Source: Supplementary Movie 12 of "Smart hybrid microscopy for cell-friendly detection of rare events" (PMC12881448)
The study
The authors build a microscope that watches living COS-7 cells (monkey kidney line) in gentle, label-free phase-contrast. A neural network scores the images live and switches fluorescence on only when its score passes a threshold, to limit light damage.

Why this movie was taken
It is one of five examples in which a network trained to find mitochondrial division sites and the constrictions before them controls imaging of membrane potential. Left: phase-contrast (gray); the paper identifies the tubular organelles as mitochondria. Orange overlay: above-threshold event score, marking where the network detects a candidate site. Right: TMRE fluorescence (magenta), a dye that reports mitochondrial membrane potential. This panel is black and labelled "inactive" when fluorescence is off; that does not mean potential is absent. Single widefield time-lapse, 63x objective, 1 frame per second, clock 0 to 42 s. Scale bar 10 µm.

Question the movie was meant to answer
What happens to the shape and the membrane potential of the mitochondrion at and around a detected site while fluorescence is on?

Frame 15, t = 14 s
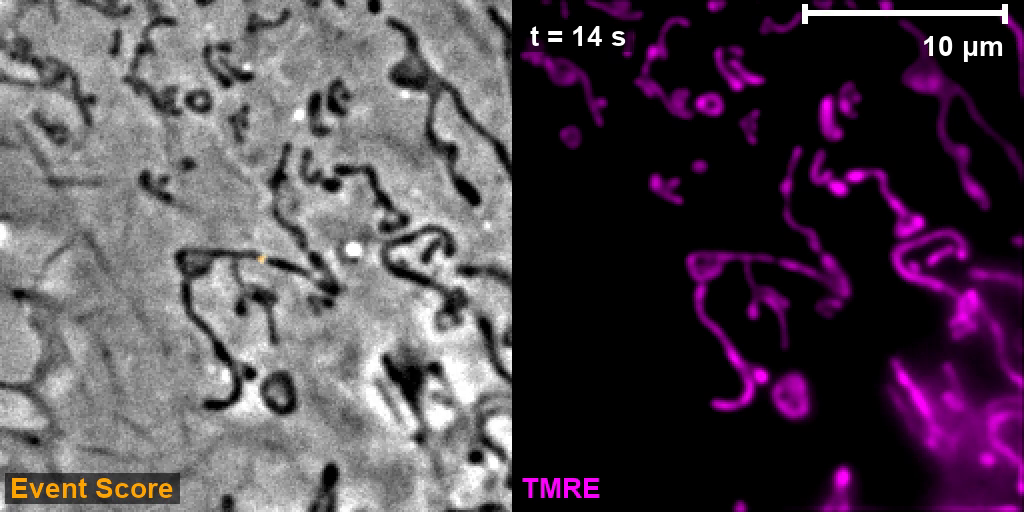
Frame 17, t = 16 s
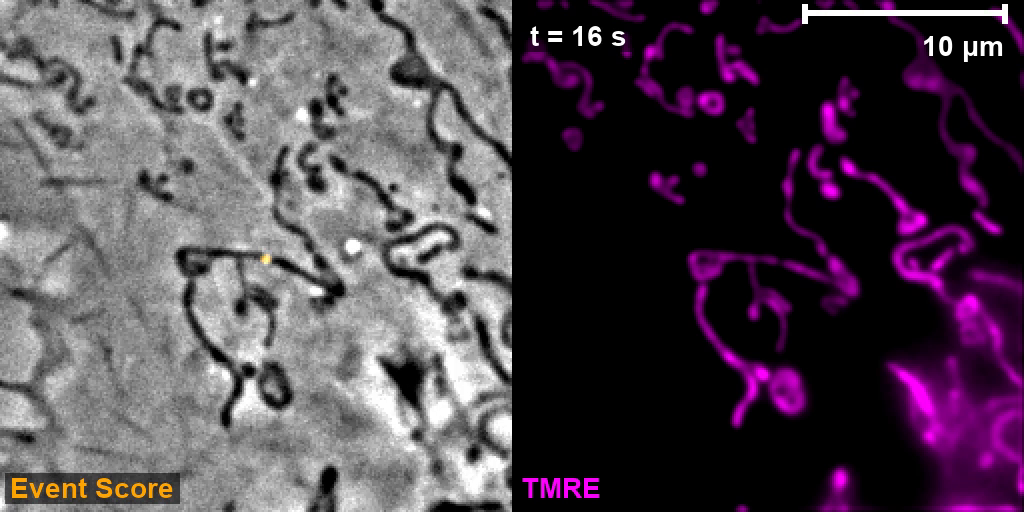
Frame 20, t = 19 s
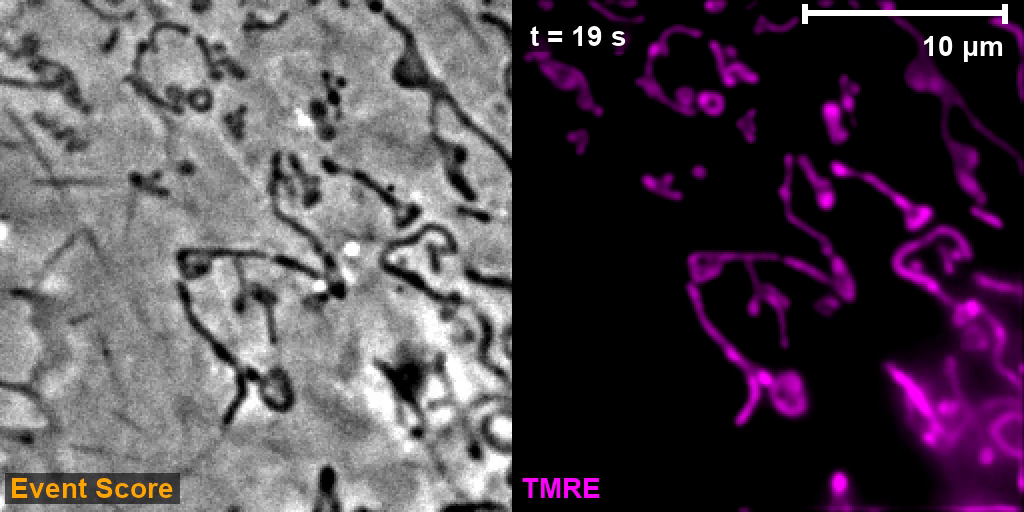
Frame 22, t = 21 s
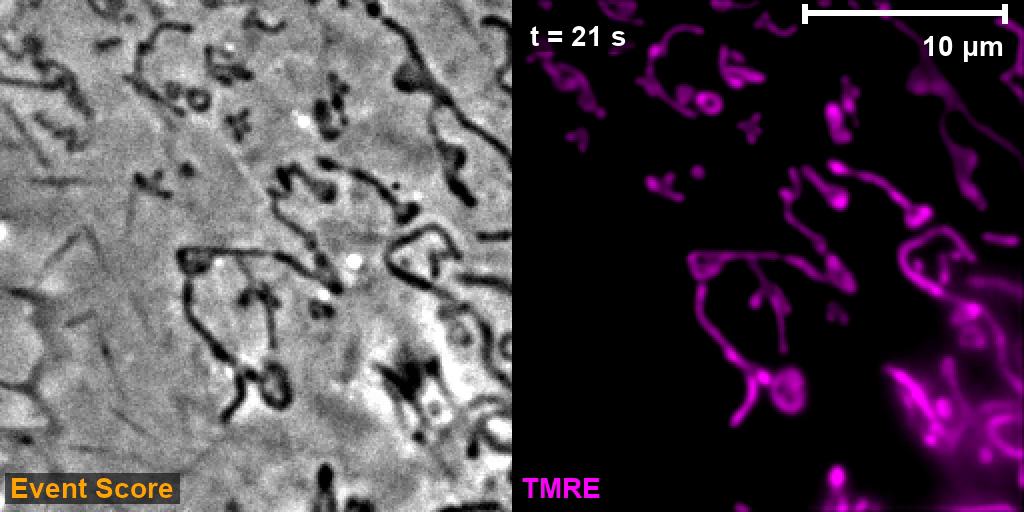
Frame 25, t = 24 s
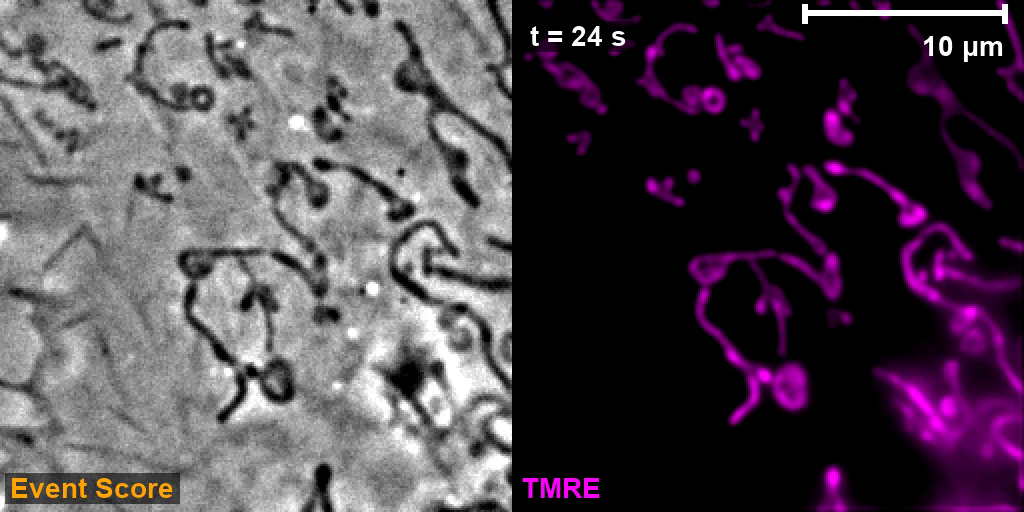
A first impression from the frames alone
One branched mitochondrion loses TMRE gradually while its neighbours mostly keep theirs. Seen: from 14 to 33 s, by the estimates in my notes, the bulb loses about half its TMRE and the arm tip about 40%, while most neighbours lose 5-15%. The organelle stays dense in phase contrast. The decline is smooth and mostly after 18 s, unlike the abrupt, reversible flickers described elsewhere. Inference: a partial, single-organelle depolarisation during illumination, possibly light-induced in a mitochondrion that was already weak when imaging began. The network scored one of its arms at 8 s, before any excitation, and again at 28 s, so shape stress may have preceded the loss. Swelling that dilutes the dye or a tilt out of focus could contribute.

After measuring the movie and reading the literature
One swelling mitochondrion fades while its neighbours hold
During 19 seconds of fluorescence imaging, one branched mitochondrion in one cell steadily lost about half of a dye that reports membrane voltage while its main bulge enlarged, whereas nine measured neighbouring regions each lost 7 to 16% of their brightness.

First, what could not be tested: these files hold no potential-independent marker, no z-stack, no dose variation and no TMRE before illumination. Depolarisation and its cause are therefore inferred, from one organelle in one movie.

TMRE accumulates in mitochondria according to membrane potential, so a mitochondrion that fades while its neighbours do not is a candidate for depolarisation. The branched organelle at the upper right of Movie 12 does this. Between 14 and 33 s its bulb falls to 0.45 of its starting brightness and its arm bead to 0.57, while 9 of 9 usable neighbour boxes keep 0.84-0.93. In a separate survey 2 of 46 spots fell below 0.60, both on this organelle. Neighbours of lower starting brightness keep their dye, so neither uniform bleaching nor a display offset explains it.

Selectivity is not perfect. A small mitochondrion at the left loses about a third by summed signal or tracked peak, and one discarded box reads 0.67. Another object sums to 0.60, probably because its tracked area split, since its fixed box keeps 0.81.

Phase contrast adds that the bulb enlarges, from about 1,360 to 1,860 pixels, and its core lightens. Dilution would lower brightness, but the summed bulb signal also falls, by 56-63%. Yet swelling does not predict fading: a nearby end-body enlarged and lightened too and kept its TMRE. Part of the bulb change preceded fluorescence, then briefly reversed.

The fall is smooth but not simultaneous. The bulb declines from the first fluorescence frame; the bead is flat until 18 s; the right arm brightens, then drops at 18-23 s when followed along its length, and by far less in fixed windows. This staggered pattern is not expected of a single equipotential compartment, so local tilt or dye chemistry stays open.

Partial depolarisation remains the best reading, about 65%. Light as its cause is plausible, since exciting a sister dye depolarises individual mitochondria, but untested. 'Already weak' is not supported: the bulb and tip started within the range of neighbours.

The source paper crops this organelle out of Fig. 3h and discusses rapid flickers. The other four TMRE movies gave no verified repeat, but low readings in Movie 13 and poor backgrounds make that inconclusive. The nearest paper opened, PMC4244163, already describes dye-light depolarisation of single mitochondria; what remains is one slow, partial example without recovery inside the recorded window.

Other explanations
1. Uniform bleaching: rejected; 9 of 9 usable neighbour boxes keep 0.84-0.93.
2. Display offset exaggerating dim objects: rejected; it needs about 608 display units and predicts 0.23 for a neighbour at 90, where 0.84-0.93 is seen.
3. Dilution by swelling alone: about 8%. It lowers peaks but should not cut the summed signal by 56-63%; clipping of dim pixels at zero could exaggerate this sum.
4. Tilt or local defocus: about 10%. Global phase sharpness is nearly steady (13.1 to 12.5-12.8), but this does not test local tilt.
5. Export or redistribution of dye: about 5%. The visible sum drops at least 44%, but the organelle leaves the field at the top and right.
6. Faster local bleaching, unquenching or other dye chemistry without depolarisation: about 12%; needs a second marker.
7. Dim mitochondria lose dye faster in general: not supported; start-to-ratio correlation -0.4 in this movie, -0.23 to -0.72 in the others, all the opposite sign, though regression to the mean affects it. The small dim mitochondrion that loses about a third by sum is one object in its favour.

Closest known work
Nearest: PMC4244163 (opened by passages): TMRM illumination in mouse myotubes triggers depolarisation of individual mitochondria, with a slow decline to 75-80%; also states that high-conductance pore opening gives sustained depolarisation with swelling. Same: dye light, single mitochondria. Differs: reversible flickers, myotubes. Left as new: only one example of a slow, partial, unrecovered fade over 19 s in a COS-7 bystander, with paired phase images.
PMC6856616 (opened by passages): laser-hit mitochondria lose TMRE progressively along their length within about 1-2 s, with a matrix marker kept. Differs: focal high-power pulse, far faster.
PMC10691360 (opened by passages): photo-oxidative stress swells certain mitochondria after about 60 s. Differs: added photosensitiser; no potential readout in the passages read.
PMC3587568 (opened by passages): TMRM fluctuations of individual mitochondria in neurons.
PMC5762872 (opened, few relevant passages): uncoupled mitochondria become globular (abstract).
PMC8278022 (not opened; abstract only): spontaneous transient depolarisations.

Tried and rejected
Rejected: uniform bleaching and display offset. Judged unlikely but not excluded: dilution, local tilt, redistribution, dye chemistry. Not supported: 'dim mitochondria fade faster'. Inconclusive: repeat search in Movies 13-16. Failed: the Fig. 3h flicker as positive control, not visible in the decoded movie; hence only the fading bulb itself shows that the survey detects a loss. One automatic control, the disc at (275,435), was lost by the mask and its zeros are not a TMRE loss. The score on the thin right arm at 8 and 28 s cannot be linked causally to the loss, which is greatest in the bulb.

